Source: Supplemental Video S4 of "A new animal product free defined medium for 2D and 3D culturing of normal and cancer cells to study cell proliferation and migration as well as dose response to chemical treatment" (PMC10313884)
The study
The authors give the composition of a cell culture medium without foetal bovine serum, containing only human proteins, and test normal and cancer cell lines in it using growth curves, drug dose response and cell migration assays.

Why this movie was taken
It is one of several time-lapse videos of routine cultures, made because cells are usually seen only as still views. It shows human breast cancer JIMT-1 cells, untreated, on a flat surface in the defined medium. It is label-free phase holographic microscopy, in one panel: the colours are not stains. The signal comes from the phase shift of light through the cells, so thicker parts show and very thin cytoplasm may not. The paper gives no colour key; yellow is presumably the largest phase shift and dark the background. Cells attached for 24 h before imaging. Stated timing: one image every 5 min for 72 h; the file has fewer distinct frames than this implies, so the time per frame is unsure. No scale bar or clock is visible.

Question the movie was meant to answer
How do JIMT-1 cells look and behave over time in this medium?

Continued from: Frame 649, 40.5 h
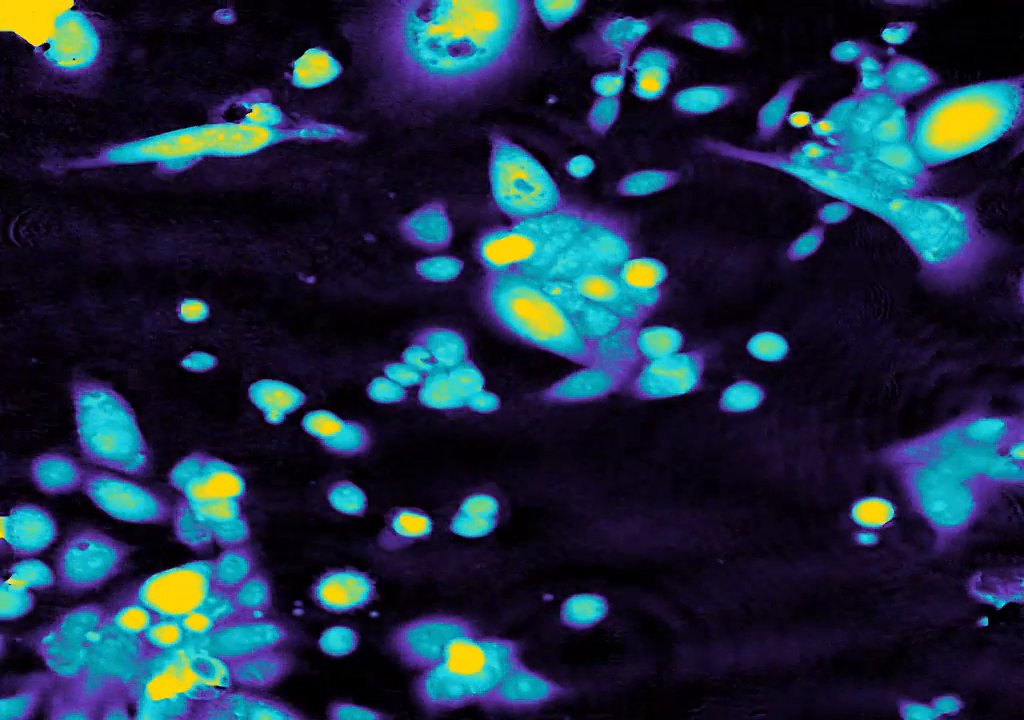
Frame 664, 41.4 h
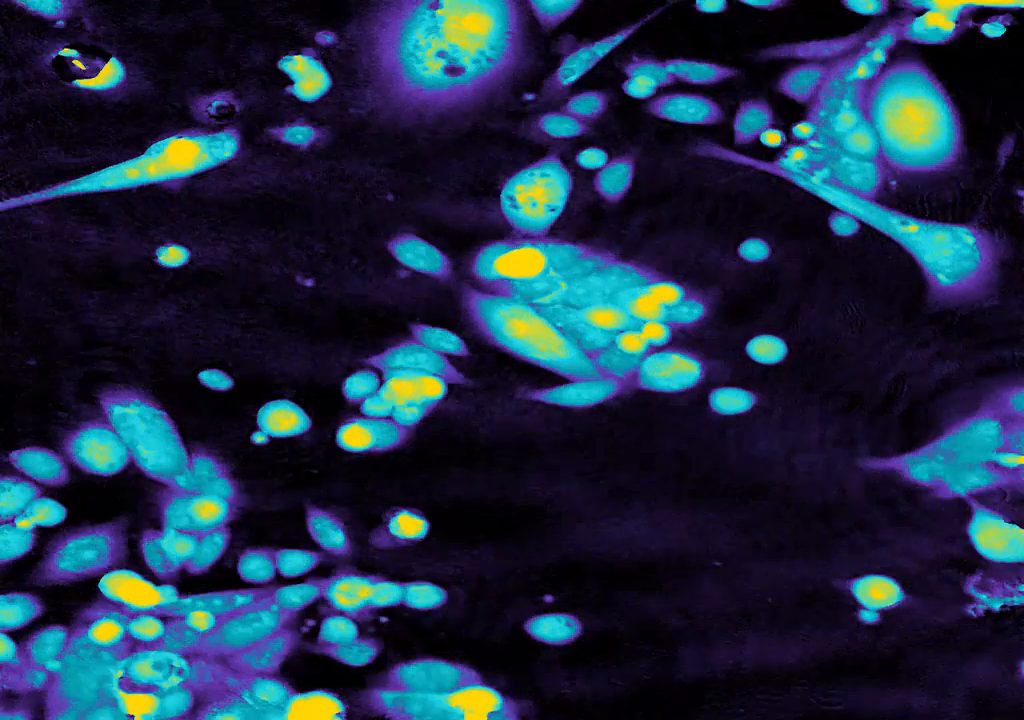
JIMT-1 cells again show two divisions close together. At the edge of the central group, one thick, round cell becomes two smaller bodies by 40.8 h. A neighbour then rounds, thickens and is two bodies by about 41.1 h. All four remain there at 41.4 h, fitting mitotic rounding and cytokinesis, although nothing here shows that the timing is coordinated.

A very large, thick, round body on the lower sheet seems to try to divide and fail. It is single until 40.9 h, is about three joined lobes at 41.0 h and ragged at 41.1 h, but by 41.4 h the lobes have gathered into one elongated thick body again. A multipolar cleavage that regressed, as seen in giant ovarian cancer cells (PMC9957731), would fit; violent blebbing is the alternative. The three small thick bodies beneath it were already there and are not its products.

The older pair of daughters, probably from the division near 30 h, leaves its inactive round neighbour and migrates as a pair to another round cell, which turns lobed at 41.2 h and is more compact at 41.4 h, from blebbing, respreading or an unresolved division.

The vacuole above the central group gives way to several small ones, suggesting fragmentation or shrinkage.

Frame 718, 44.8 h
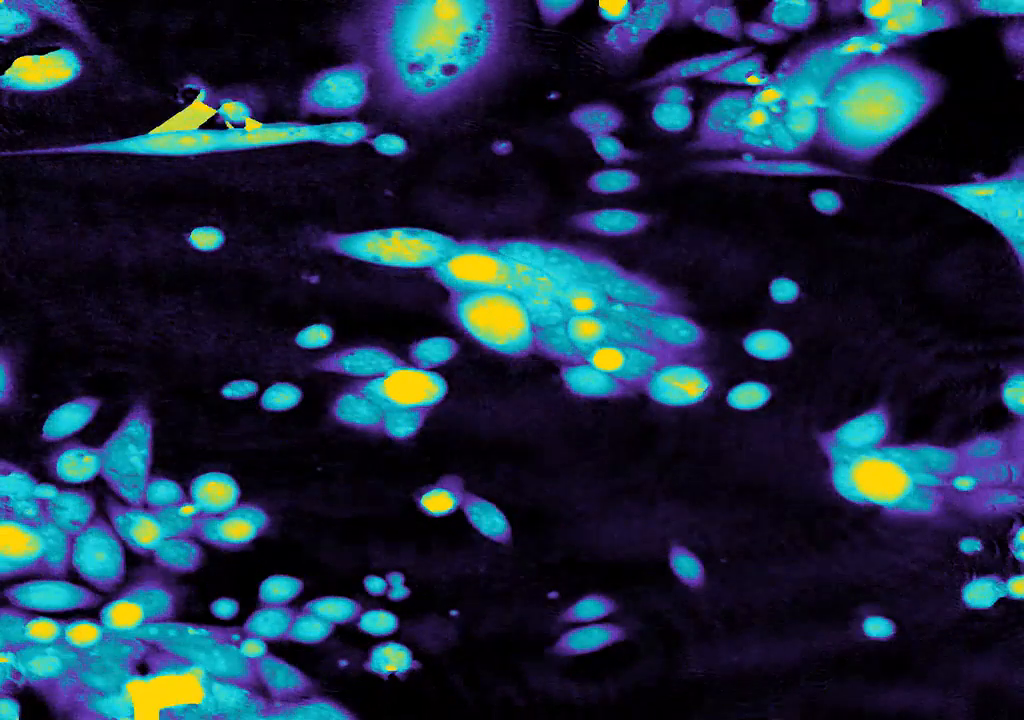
JIMT-1 cells now show how a migrating cell pays for slow rear release. The large fan-shaped cell advances broad side first while its tail thins steadily; by 43.7 h a slender, thicker body at the far end remains joined by only a fine thread, still intact at 44.8 h. It is either a trailing piece of the same cell, held by strong rear adhesions, or a second cell being towed.

The giant cell beside it elongates and thickens by 42.6 h, then rounds and flattens undivided, probably from a pulse of contraction. The vacuolated cell above the central group rounds at 42.6 h, settles against the group and stretches outward without obvious vacuoles.

Fewer thick bodies remain where the four daughters lay, fitting respreading after mitosis. Below, an isolated cell that is thick at 42.0 h is replaced by two touching bodies at 42.6 h, a probable division, although neighbouring cells blur its later lineage.

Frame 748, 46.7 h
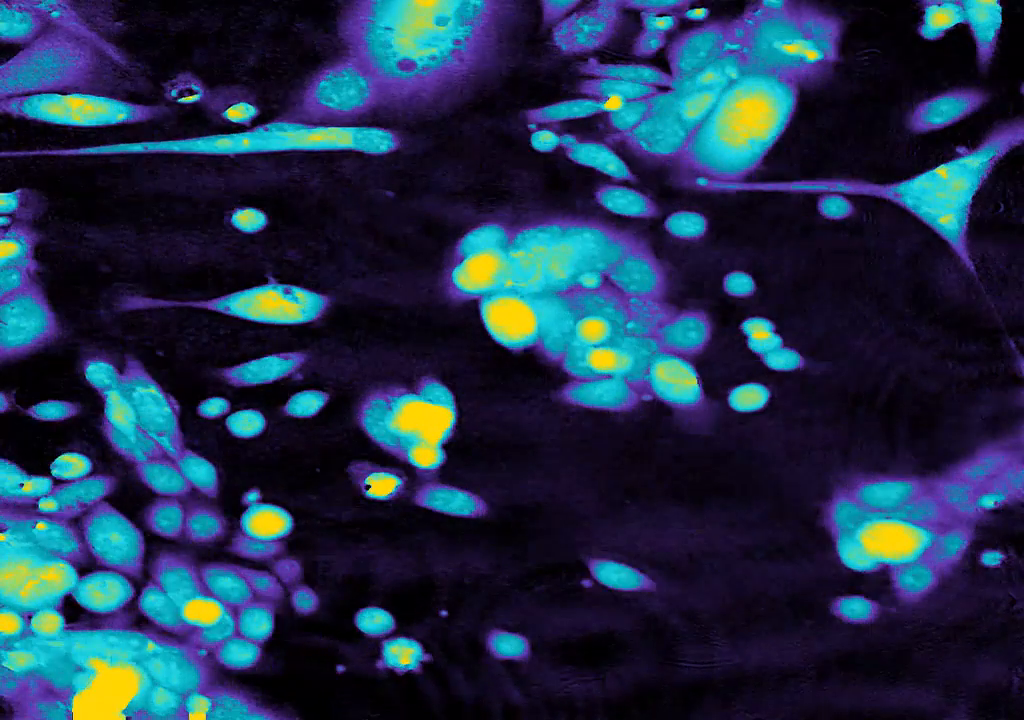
JIMT-1 cells now show that anchorage decides which end of a stretched cell gives way. The formerly vacuolated cell at the edge of the central group pushes a long process outward while its neck to its neighbours narrows. By 46.3 h the neck has released, and the body rounds and shifts toward the outer process. Its small vacuoles are visible again, so they can recur.

The fan-shaped cell reverses. From 45.4 h its body moves back along the process whose far tip stays nearly fixed, as another corner stretches into a thread. I was wrong to treat that process simply as a yielding tail: its tip probably became the stronger anchor. The slender body blends into the process, favouring one cell over towing.

Beside the central group, a small cell thickens, stays single until 46.4 h and is two small bodies at 46.5 h, a probable ordinary division. The third body of the chain at 46.7 h is a separate cell that had docked beside the rounded one by 46.1 h, so a multipolar division is not needed. A small neighbouring group also merges into the lower cluster.

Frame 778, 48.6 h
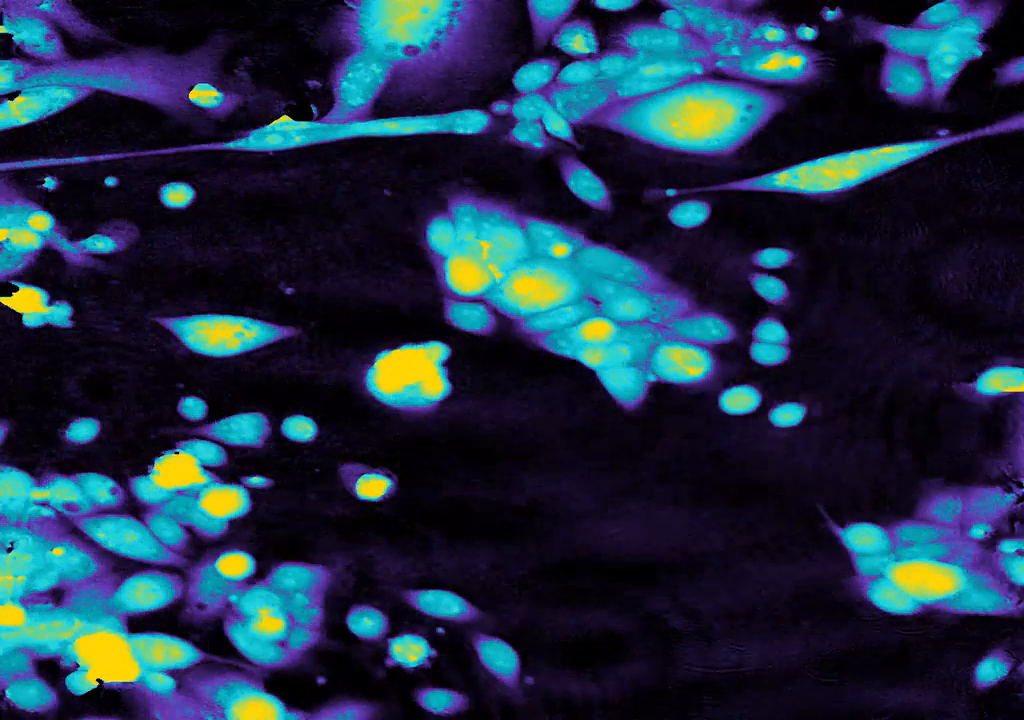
JIMT-1 cells are now releasing stored tension as overstretched anchors fail. The fan-shaped cell holds three corners until about 47.8 h, then by 48.0 h has lost its lower thread and become a thicker spindle. Its long opposite process still holds near the same spot, supporting my view that its tip is a strong anchor. At the top of the lower cluster, elongated cells thin into a narrow file and part by 47.9 h, when a very thick, round body suddenly stands there, either a cell recoiling by actomyosin contraction or one entering mitosis.

Between the central group and the lower cluster, a small group draws in its flat margin and is a compact, very thick clump by 47.5 h, so its cells now hold each other more than the surface.

The formerly vacuolated cell moves along its outer process, whose thread fades by 47.9 h, and then becomes a short spindle with two pointed ends.

The central group packs into a slanted file as its thickest cell flattens undivided. Of the three bodies beside it, the docked neighbour leaves by 47.0 h while the two from the division stay touching, as expected of sisters.

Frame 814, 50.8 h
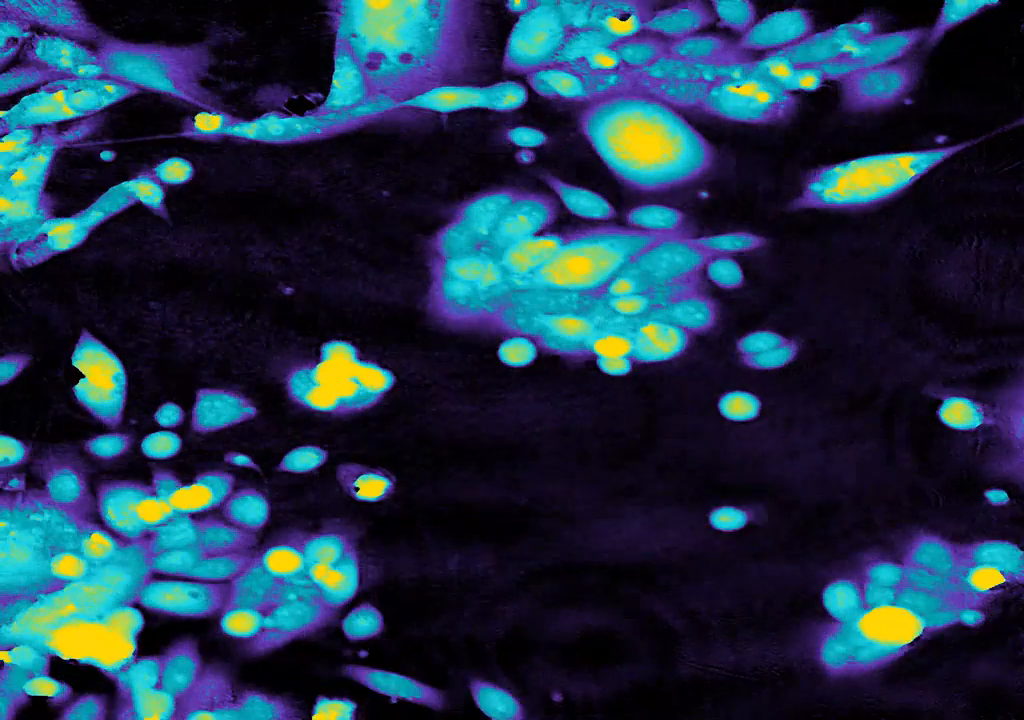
JIMT-1 cells now complete two credible divisions in the lower cluster. One thick, round cell is single until 48.5 h and two smaller bodies by 48.6–48.9 h. Both flatten by 50.1 h, fitting cytokinesis followed by daughters rebuilding adhesions. The larger thick body beside it, round since 47.9 h, elongates at 50.0 h, throws out ragged lobes for almost half an hour and is two adjoining thick bodies by 50.6 h. Two hours of rounding, then elongation and blebbing, fit a slow mitosis better than stacked cells sliding apart. A nearby dense, round cell with a thin skirt, the one that carried the membrane balloon, does not divide, so it is probably arrested or dying.

The compact clump between the groups becomes lobed and gains a thin margin while drifting away from the central group, so it is probably several cells beginning to respread.

The formerly vacuolated cell loses its pointed ends by about 49.3 h, then repolarises roughly across its old axis. Beyond the central group, a stretched spindle loses its inner thread by 50.4 h and thickens toward its remaining process, fitting actomyosin recoil. The giant cell nearby rounds undivided, while the central group broadens from a slanted file.

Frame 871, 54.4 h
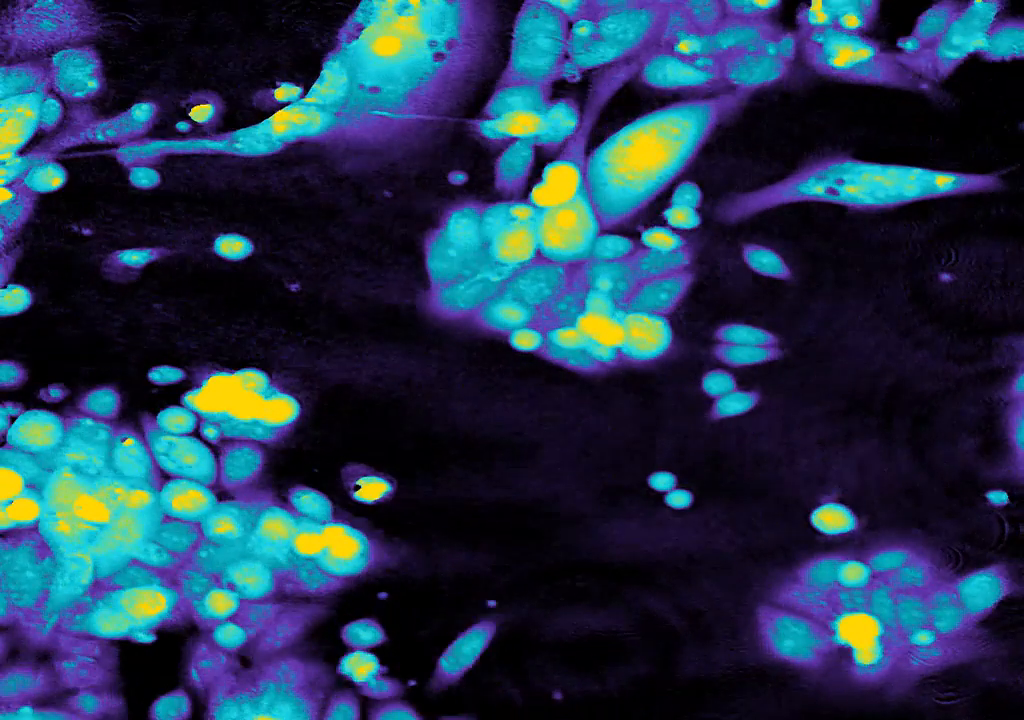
JIMT-1 cells now complete two divisions in open space, where neighbours blur them less. A small round cell just outside the central group is single at 51.3 h and two bodies by 51.4 h, and these stay paired through 54.4 h. A second isolated cell wanders as a single body until 53.8 h, is dumbbell-shaped at 53.9 h and two smaller bodies by 54.0 h, still side by side at 54.4 h.

The giant cell elongates again undivided and touches the central group by 52.0 h. Beside it, a thick group member stretches a process toward the group above from 52.3 h, and a round cell from above descends to the central group. Its two-lobed shape at 54.4 h could be division or overlap.

The thick clump between the groups drifts to the lower cluster and stays thick, so my suggestion that it was respreading was premature; its contacts with neighbours probably outweigh its adhesion to the surface. The recoiled spindle beyond the central group rebuilds an inward process and flattens, probably by forming new adhesions.

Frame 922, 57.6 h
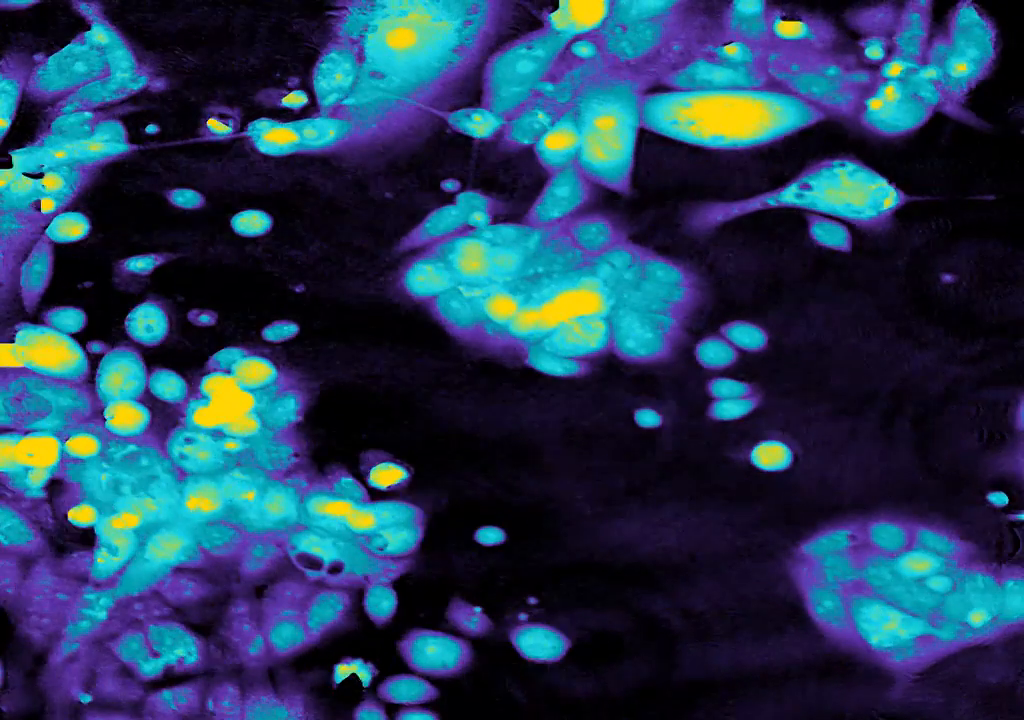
JIMT-1 daughters now become independent migrants: the small pair in open space, two bodies since 54.0 h, moves together until 56.1 h, then separates in opposite directions, supporting completed division. The two-lobed cell above the central group is compact and single from 54.9 h, so division there is unlikely. It and its thick neighbour instead shift to the group above, perhaps as adhesions there outpull the old contacts. The giant cell also leaves the central group, changes shape repeatedly without dividing and docks beside that upper group as a spindle.

The thick clump, now on the lower cluster, loosens into several thick bodies over a widening, flatter base, confirming that it is multicellular and is probably respreading after all. Thin cells also close the gap at the lower cluster's base, consistent with spreading or migration of flatter neighbours.

At the same cluster's edge, a low-phase crescent appears at 55.4 h, grows and becomes two rounded compartments by 57.0 h, probably watery vacuoles dividing, although fluid trapped between cells could look similar.

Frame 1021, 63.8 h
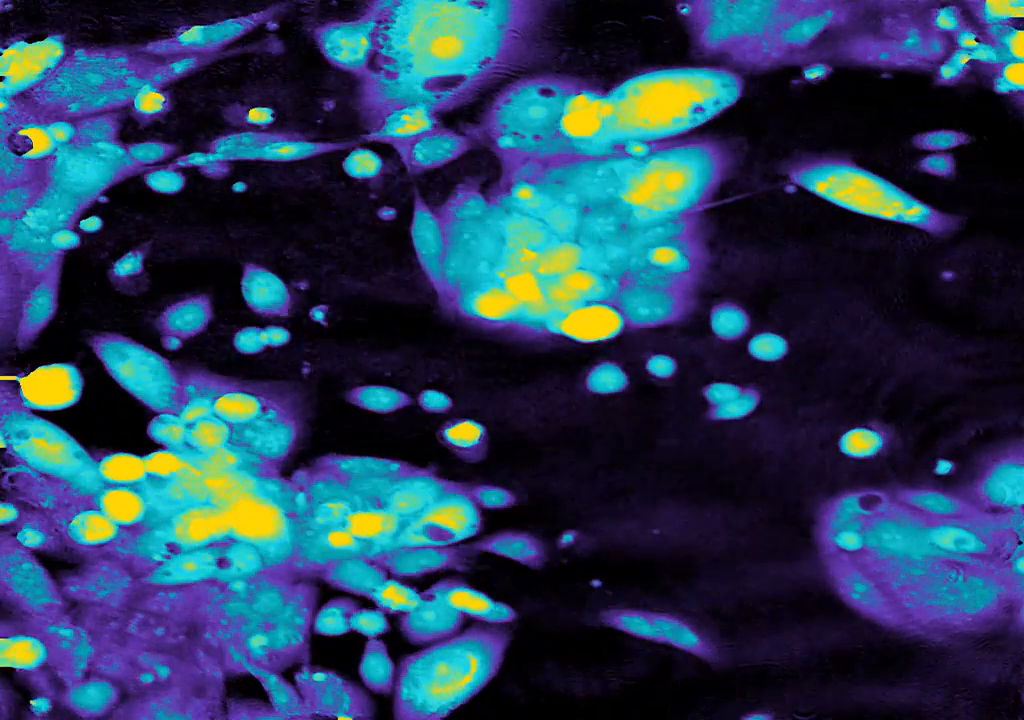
JIMT-1 cells still divide late in the culture while adhesion shifts toward the central group. Beside the lower cluster's outer edge, one thick, round cell is single until 59.4 h, two similar bodies at 59.5 h and still a pair at 60.0 h, fitting cytokinesis. A second case is less clear: just above that cluster, a small round cell elongates at 61.0 h, turns into ragged lobes at 61.1–61.3 h, gathers into a single thick body by 62.0 h and looks like two unequal, overlapping bodies from 62.5 h. That could be a blebbing division with stacked daughters, or blebbing in a dying cell. A thick body at the central group's lower edge stays undivided from 60.6 h.

A cell bridging the two groups pulls free of the upper one by 60.6 h and packs into the central group, whose contacts probably outpulled the rest. The giant spindle elongates, trailing a thread toward distant neighbours, then shortens and thickens undivided after 62.8 h, probably by actomyosin recoil. The vacuolated cell likewise keeps a long process on the central group until 62.8 h, then contracts away, leaving a fine thread, probably a retraction fibre.

Vacuoles enlarge in the large cell above, suggesting fluid uptake outpacing clearance. The far sheet flattens and loses most domes, probably through stronger spreading.

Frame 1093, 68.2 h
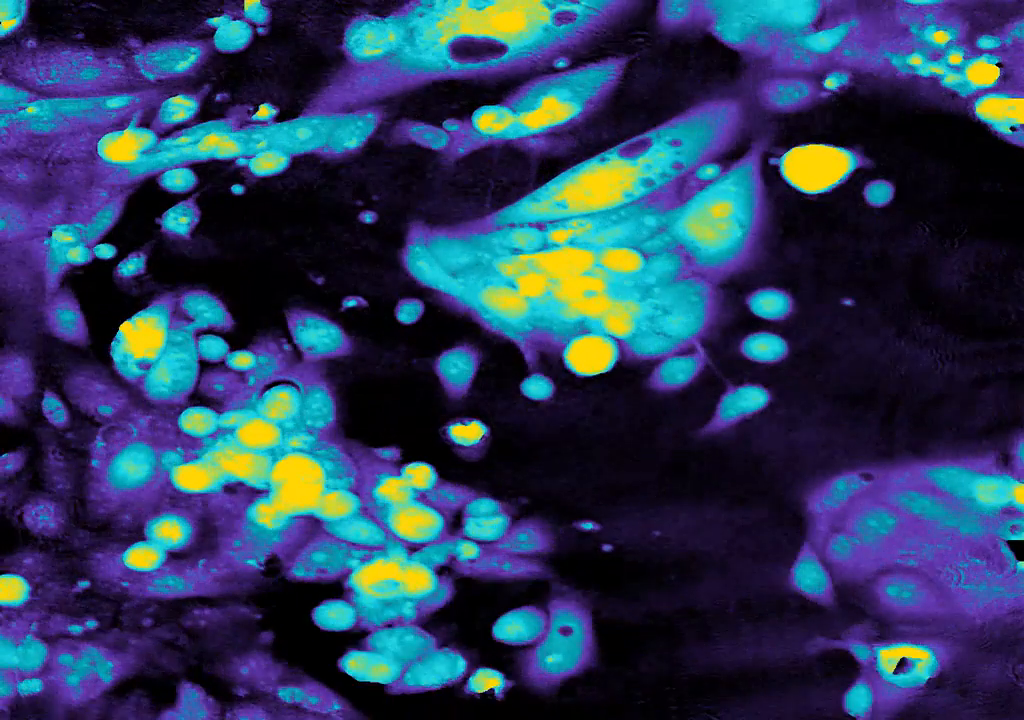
JIMT-1 cells are now reshuffling by contraction and contact. The large spindle beyond the central group keeps its stretched shape and pointed ends until 67.5 h, then by 68.2 h is a very thick, round body with only stubs left. Its adhesions must have released quickly, by actomyosin contraction or mitotic entry, which only later division would distinguish.

The giant spindle above the central group, its margin now studded with small vacuoles, packs against the group by 66.0 h and flattens along its edge, while its former companions, a vacuolated cell and a thick cluster, pull away, so the new contacts probably outpulled the old. In the lower cluster, the continuous thick ridge breaks into separate round bodies, confirming several cells, and bare surface opens where the sheet below draws back.

In the giant cell above, one large vacuole now dominates, fitting swelling or fusion. The round body below the central group remains undivided, suggesting arrest.

The small pair above the lower cluster looks like one thick body at 64.5–66.0 h and two again by 67.0 h, so whether these are stacked daughters, an incompletely divided cell or two overlapping neighbours stays open.

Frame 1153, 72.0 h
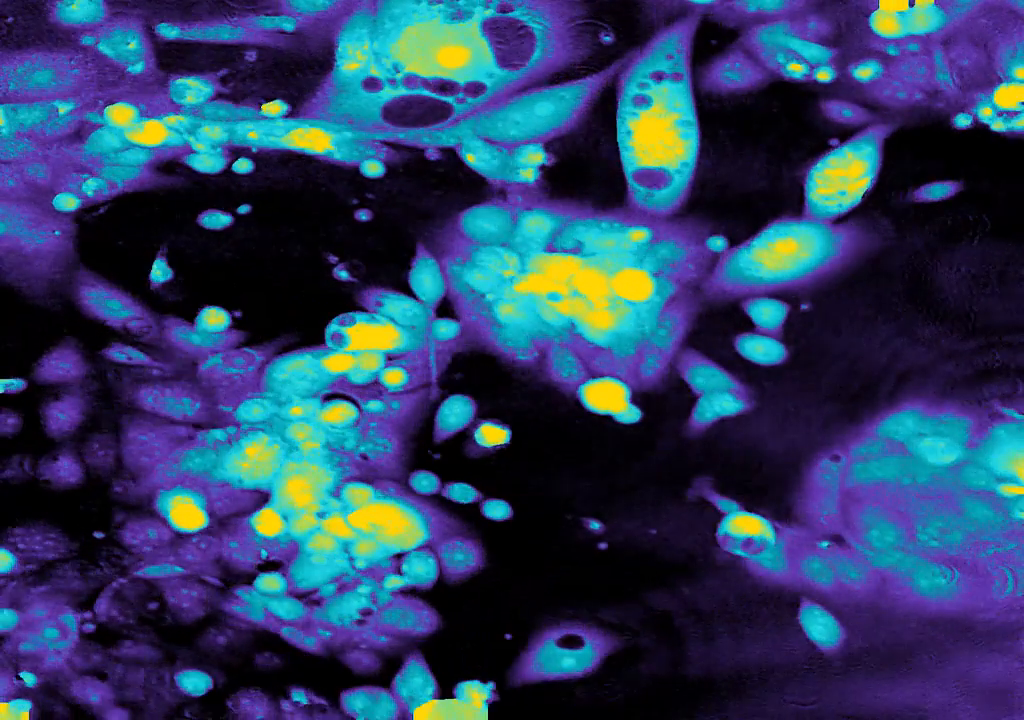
JIMT-1 cells end the movie still contracting, respreading and exchanging contacts, so the defined medium still supports motility at 72 h. The large spindle that had rounded beyond the central group puts out points by 70.1 h and is a tapered, undivided cell by 70.8 h, so its rounding was probably actomyosin contraction, not mitosis. The vacuolated cell peels off the central group from 69.5 h, shortens, then stands upright with its lower end near the group, while another member leaves the same side and moves next to the spindle.

In the lower cluster, a thick, ring-like mass flattens by 69.5 h, and thin cells cover much of the bare surface beneath, probably as adhesion overcomes contraction. Its upper vacuolated cell climbs toward the central group until slender cells nearly bridge the gap.

The giant cell's single dominant vacuole did not last: several swell by 70.8 h, suggesting continuing fluid uptake. The supposedly arrested body below the central group becomes lobed, from division, blebbing or a joining neighbour.

